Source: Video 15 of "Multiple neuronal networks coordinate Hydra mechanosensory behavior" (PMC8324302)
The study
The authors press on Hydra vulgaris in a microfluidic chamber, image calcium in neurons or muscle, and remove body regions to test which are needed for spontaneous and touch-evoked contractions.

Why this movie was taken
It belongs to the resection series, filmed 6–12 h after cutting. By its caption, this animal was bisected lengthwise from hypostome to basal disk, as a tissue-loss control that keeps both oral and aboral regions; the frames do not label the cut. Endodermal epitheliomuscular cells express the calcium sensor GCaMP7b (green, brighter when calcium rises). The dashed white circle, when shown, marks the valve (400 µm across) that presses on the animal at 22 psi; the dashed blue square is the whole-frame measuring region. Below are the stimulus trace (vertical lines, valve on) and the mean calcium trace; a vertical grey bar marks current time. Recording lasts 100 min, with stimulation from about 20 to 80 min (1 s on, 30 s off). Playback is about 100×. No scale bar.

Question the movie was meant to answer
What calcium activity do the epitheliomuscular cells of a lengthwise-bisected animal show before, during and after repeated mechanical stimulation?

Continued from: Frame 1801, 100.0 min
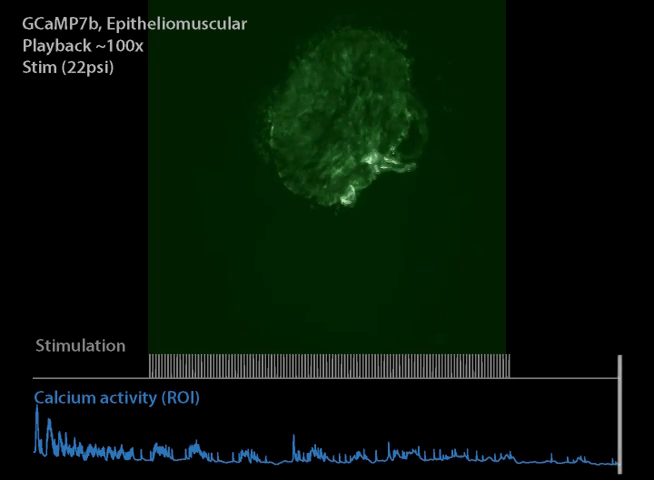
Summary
Hydra's endodermal epitheliomuscular cells form a contractile sheet. From other work, the nerve net drives the sheet and gap junctions help spread excitation. In this half-animal, the endoderm fired strongly without touch: body-wide calcium rises came near 0.4, 2.4, 4.4, 5.6 and 7.1 min, with abrupt tentacle shortening in the later ones. The rises then became smaller and frequent, and quieted from about 17 min.

Under regular pressing from about 20 to 81 min, the tissue fired in bouts (about 20–23.5, 27–30.5, 35–40, 47–51, 54–58 and 64–66 min) separated by isolated pulses and quiet. In quiet the body lengthened between its tentacle side and the opposite flank and the tentacles extended; in bouts it shortened along that line and widened, as in a longitudinal contraction. Several firings, most strongly one at 44.4 min, lit a patch opposite the tentacles together with the oral end while the middle stayed dim. The clear isolated pulses came soon after presses. After pressing, body-wide rises were few and small, but local firing continued to 100 min. A slowly changing excitability probably shaped the bouts, with nerve-net drive coordinating the two ends.

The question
The movie answers most of this. Before pressing, the half-animal shows large spontaneous body-wide rises that shrink into frequent smaller ones (0.4–7.3 min; trace to 20 min). During pressing, it shows bouts, isolated pulses and long quiet spells rather than a response to every press (37.3, 41.1, 47.8, 52.0 min). Touch probably evokes brief pulses: all 21 of the clearest pulses in the trace between 20.6 and 81.8 min peak in the half-cycle after a press, typically about 8–9 s after it, whereas pulses before pressing, and those of an unpressed bisected animal in the same study (Video 14), show no such timing. After 50 min about one press in four is answered; within dense bouts individual responses cannot be separated. Afterward, the trace is nearly flat, with sparse pulses and local firing (83.7–100.0 min). Bouts need no touch: calcium began rising before the first press at 19.8 min, and the unpressed half fires in clusters throughout, also with falling amplitude. The same timing test shows no locking in one pressed intact animal (Video 5), where large spontaneous bursts dominate, so the size of the response should not be generalised from one recording. Bleaching may lower the later signal.

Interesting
1. Two rhythms coexist: slow bouts that ignore the press rhythm, and brief pulses tied to it. A slow nerve-net or epithelial cycle may decide which presses succeed. I am confident of the bouts, fairly confident of the pulse timing, and only moderately of gating. Imaging neurons and endoderm together, with randomly timed presses in several halves, would test this.

2. A bounded endodermal patch opposite the tentacles lights at 27.1, 35.6, 44.4, 47.3, 60.7 and 65.8 min, usually with the knob or tentacle bases and with a dim middle. It lies beside the valve, not under it. It may mark the aboral end, driven by contraction-burst neurons that run the body's length (PMC11452936), a coupling boundary or wound excitability; the unpressed half also brightens strongly at its aboral end in contractions. The recurrence is clear, the cause uncertain. Fast imaging, gap-junction block and mapping the cut would separate these.

3. Tentacle length and endodermal calcium can dissociate: the nearer tentacle is bright yet extended at 68.9 and 100.0 min, but a bright stub at 71.0. Nerve cells are reported absent from tentacle endoderm (PMC10942621), so its calcium probably arrives through epithelial coupling, while ectodermal processes may set length. Contraction onset could explain the bright extended views, so I am moderately sure. Two-sensor imaging of both layers at several frames per second would test it.

